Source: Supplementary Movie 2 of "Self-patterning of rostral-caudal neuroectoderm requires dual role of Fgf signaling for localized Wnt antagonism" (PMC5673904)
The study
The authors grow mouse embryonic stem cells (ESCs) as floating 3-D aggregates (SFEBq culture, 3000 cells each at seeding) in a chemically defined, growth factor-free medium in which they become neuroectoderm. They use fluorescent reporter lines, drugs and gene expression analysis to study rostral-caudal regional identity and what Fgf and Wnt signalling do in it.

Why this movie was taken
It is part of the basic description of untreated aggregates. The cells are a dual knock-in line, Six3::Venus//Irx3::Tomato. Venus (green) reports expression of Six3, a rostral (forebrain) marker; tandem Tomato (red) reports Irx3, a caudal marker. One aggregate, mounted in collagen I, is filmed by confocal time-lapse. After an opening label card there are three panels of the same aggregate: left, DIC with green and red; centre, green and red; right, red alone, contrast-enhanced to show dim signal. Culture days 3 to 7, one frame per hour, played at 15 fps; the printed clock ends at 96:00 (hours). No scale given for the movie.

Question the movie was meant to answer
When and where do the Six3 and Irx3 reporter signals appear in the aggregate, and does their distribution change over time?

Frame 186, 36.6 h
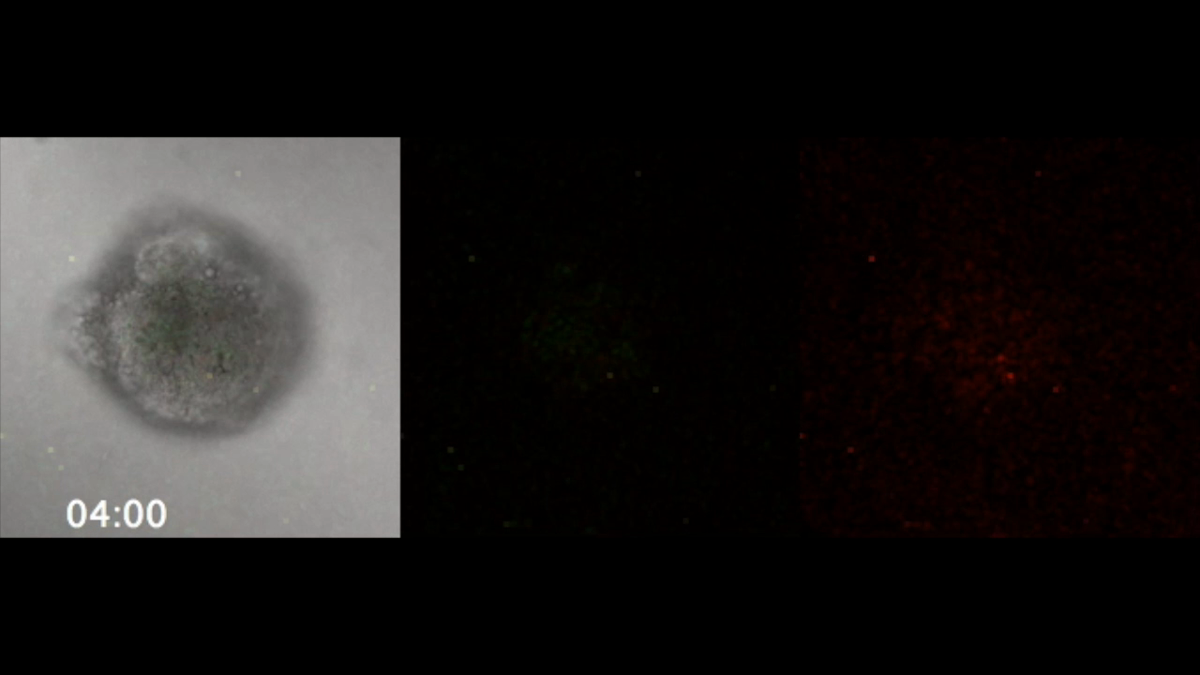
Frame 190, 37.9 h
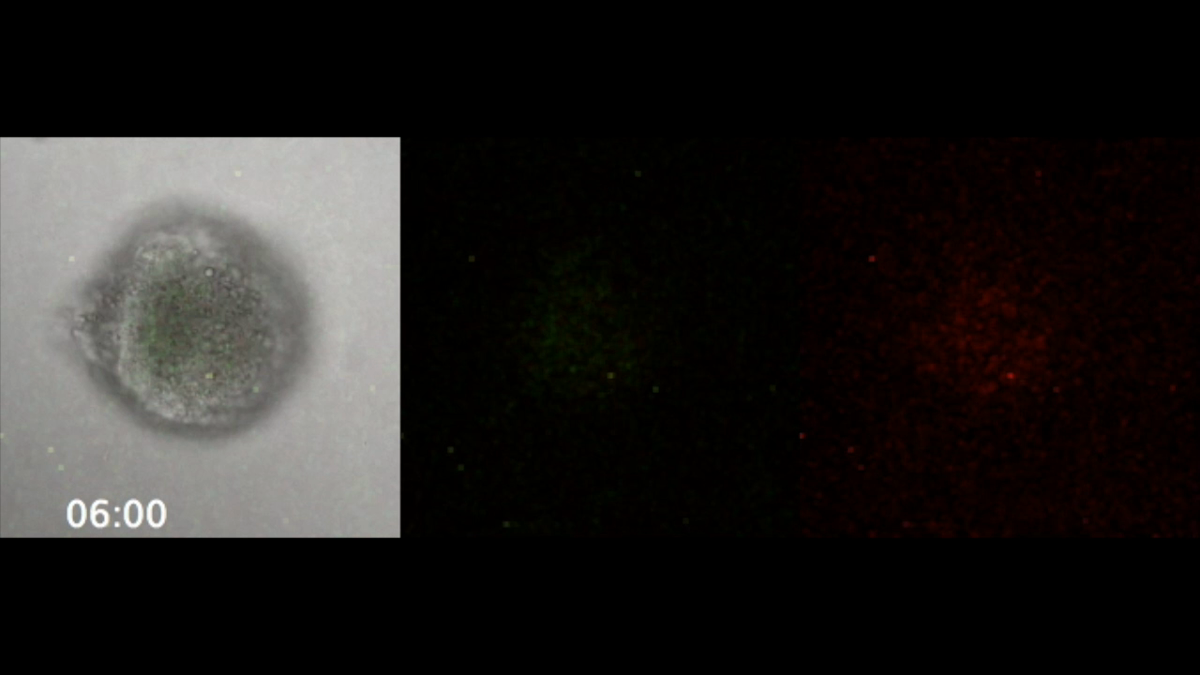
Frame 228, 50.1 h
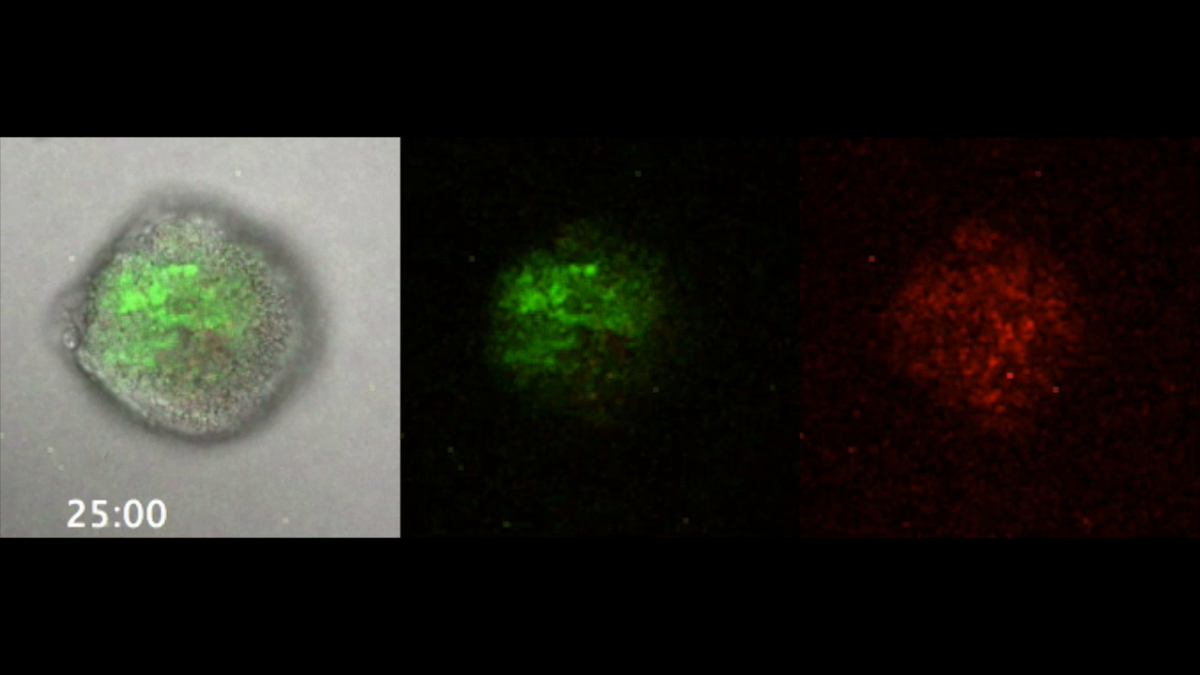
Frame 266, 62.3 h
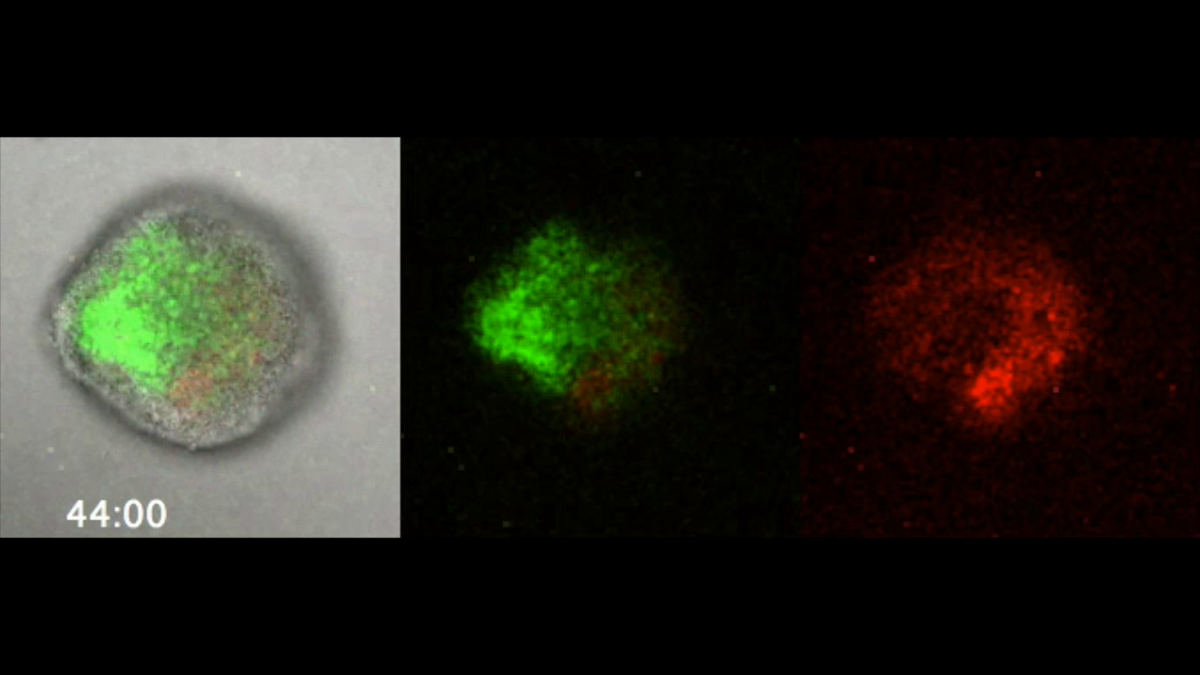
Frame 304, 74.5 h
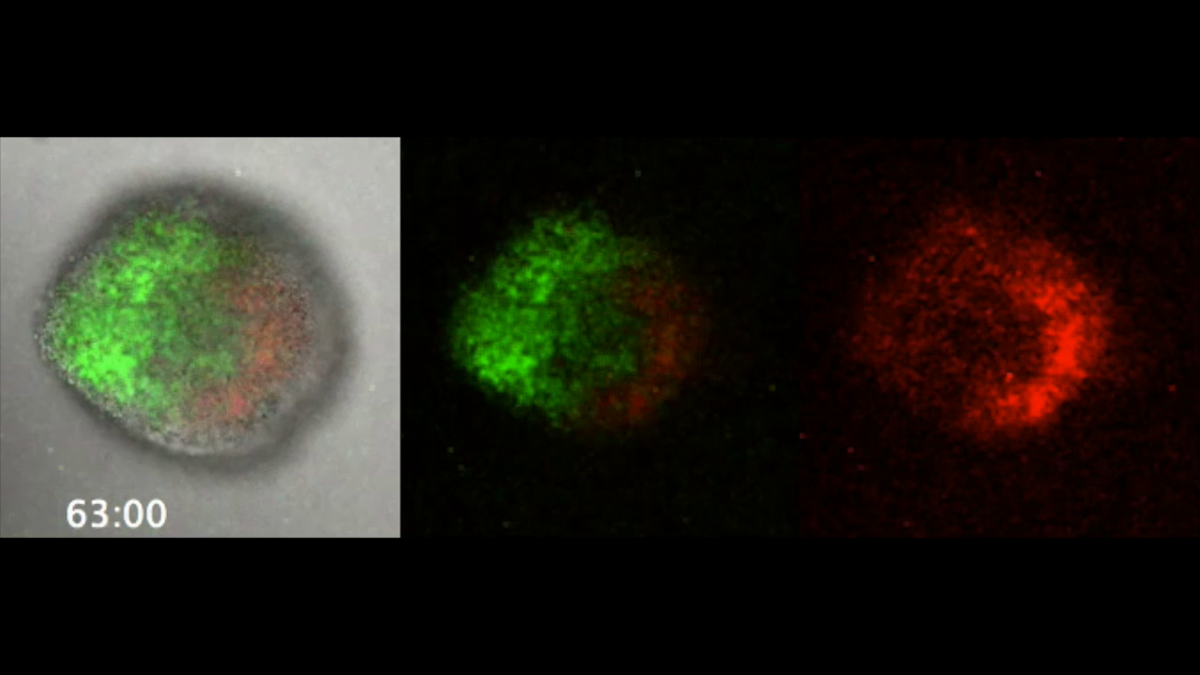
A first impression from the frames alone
Irx3 reporter first becomes distinct in a focal Venus-poor hole next to the strongest Six3 cells, then lies nearer the rim. Seen: at 23:00 Venus has a small gap near the middle; by 28:00 the brightest Tomato is a compact patch in that gap, and from 32:00 to 44:00 the brightest Tomato lies progressively nearer the rim until it is one end of the crescent. Inference: if caudal identity simply followed a smooth gradient from the far pole, Tomato should appear first at that pole. A focal start beside Six3-high cells suggests local escape from Six3 repression, a local Wnt source, or a founder group that is later displaced or sorted outward. The Venus gap may precede clear Tomato, which would put Six3 loss before Irx3 gain, but slow reporter maturation prevents ordering the genes.

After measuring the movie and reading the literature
Early caudal spot shifts as nearby tissue moves
In one brain-like ball of mouse stem cells, a small spot of strong caudal-gene reporter lit up beside forebrain-type tissue and travelled toward the edge while much of the neighbouring tissue moved the same way; whether the spot also moved on its own could not be told.

The limits come first: one aggregate, one focus, a two-dimensional view and no resolved cells. Repetition could not be tested, because 0 of the 4 other movies carry the Irx3 reporter.

The question is where strong caudal reporter first appears in a self-patterning neural aggregate and whether that spot moves to the future caudal side. The spot is real: from hour 23 Tomato rises above comparable sites, reaching a contrast of 6-7 robust SD at 28-29 h, and the unenhanced red channel shows it too. Bright Venus tissue stays low in red, so it is not bleed-through.

Three details of the first description need correction. Dim Tomato is present across the imaged cap hours earlier. Venus is lowest at the site at 17-23 h, but when Tomato is most focal the patch lies at the edge of the gap. And the far half is already slightly redder by 28 h.

The focus then travels. Its peak passes through intermediate positions, and the midpoint brightens and dims; a no-motion crossfade does neither. Venus at 4 of 5 tracked sites, in 12 of 12 tracks, moved the same way by 26-51 px, while the top site was nearly still. The tracker returned almost no vertical motion on static and crossfaded controls and 42-43 px for an imposed 45 px. Shared tissue motion is therefore the leading explanation, at even odds. Against it, the Tomato patch moved 44-58 px, more than most Venus tracks, Tomato tracks elsewhere disagreed with Venus, correlations were modest, and dense flow found only about 18 px for Venus at the patch. Added movement of Tomato cells remains possible.

Most of the crescent rises in place on the right, where the peak later jumps; the patch is not shown to found the whole caudal domain. The argument against a far-pole gradient is weak, because fluorescence fades well inside the DIC outline and the image centre may be near surface. A Wnt source and release from Six3 repression are untested; in the one Wnt-reporter movie, signal starts at the rim opposite Rax.

The paper states that Irx3 is global at day 4 and reciprocal at day 5, shows frames bracketing this episode, Six3 cells clustering and another day-5 aggregate with focal Tomato. Moving, consolidating marker patches are known in gastruloids. Searches found no displaced Irx3 focus. What remains new is a small episode in one aggregate. Photoconverting the focus with 3-D nuclear tracking would decide.

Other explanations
1. Projection/geometry (0.5 as a contributor, not exclusive): fluorescence halves by 75-90 px from the centre at 18-30 h, while a threshold DIC outline gives 116-146 px (partly leaking). Only a cap is sampled; the image centre may be the near surface and an earlier far-pole signal could be missed. This undercuts the argument against a far-pole gradient. It does not erase the focus, up about fourfold when the right side is up about 1.8-fold.
2. Tomato cells moving or sorting relative to neighbours, alone or on top of tissue flow (0.2): supported by the larger Tomato shift and discordant Tomato tracks; not separable without cells.
3. Travelling wave of Irx3 activation through still cells (0.15): the continuous peak alone would fit; Venus motion and the origin losing a long-lived fluorophore (established knowledge) speak against it.
4. Whole-aggregate roll (0.1): the nearly fixed top site is against rigid roll; partial roll or folding is not excluded.
5. Local Wnt source or release from Six3 repression (cannot tell): no Wnt reporter or perturbation here. Movie 5 starts at the opposite rim, which does not support a central source but is one other aggregate and line. The early Venus gap fits derepression; the patch at its edge and reporter delay leave order open.
6. Noise, hot pixel, display stretch: rejected. A fixed hot pixel at (210,240) lies near the destination.

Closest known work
Nearest, opened: PMC5673904 (source). Same aggregate, same global-to-polar Irx3 sequence, and Six3 cells shown gathering into clusters (Fig. 2c). Left as new: the brief Irx3 focus at a Venus-gap edge and its travel, in 1 aggregate.
Opened in passages: PMC11607688, mouse gastruloids; T polarises with aggregate-wide gain and loss and highly motile T+ cells, authors suggest sorting plus signalling; same kind, different marker and culture. PMC4833820, Rax::GFP/7Tcf::Cherry SFEBq day-7 patterns; no Irx3 onset found. PMC12390842, live human brain organoids, WLS marks earliest non-telencephalic regions; no Irx3 focus found.
Abstracts/openings only: PMC5702072 (T localises to one end), PMC13160121 (WNT-activated cells segregate into a hemisphere).

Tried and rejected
DIC tracking failed (NCC about 0.2-0.5), no conclusion. Venus landmarks at lower left, lower right and upper right were weak (minimum NCC 0.41-0.68) and are not counted among the five sites. The first claim, that the spot moved at about the same rate as its neighbours and needs no sorting, was withdrawn after a check. Bleed-through, hot pixels, contrast stretch, static crossfade and rigid roll were tested as above. Brightness dropouts after about 68 h lie outside the window.

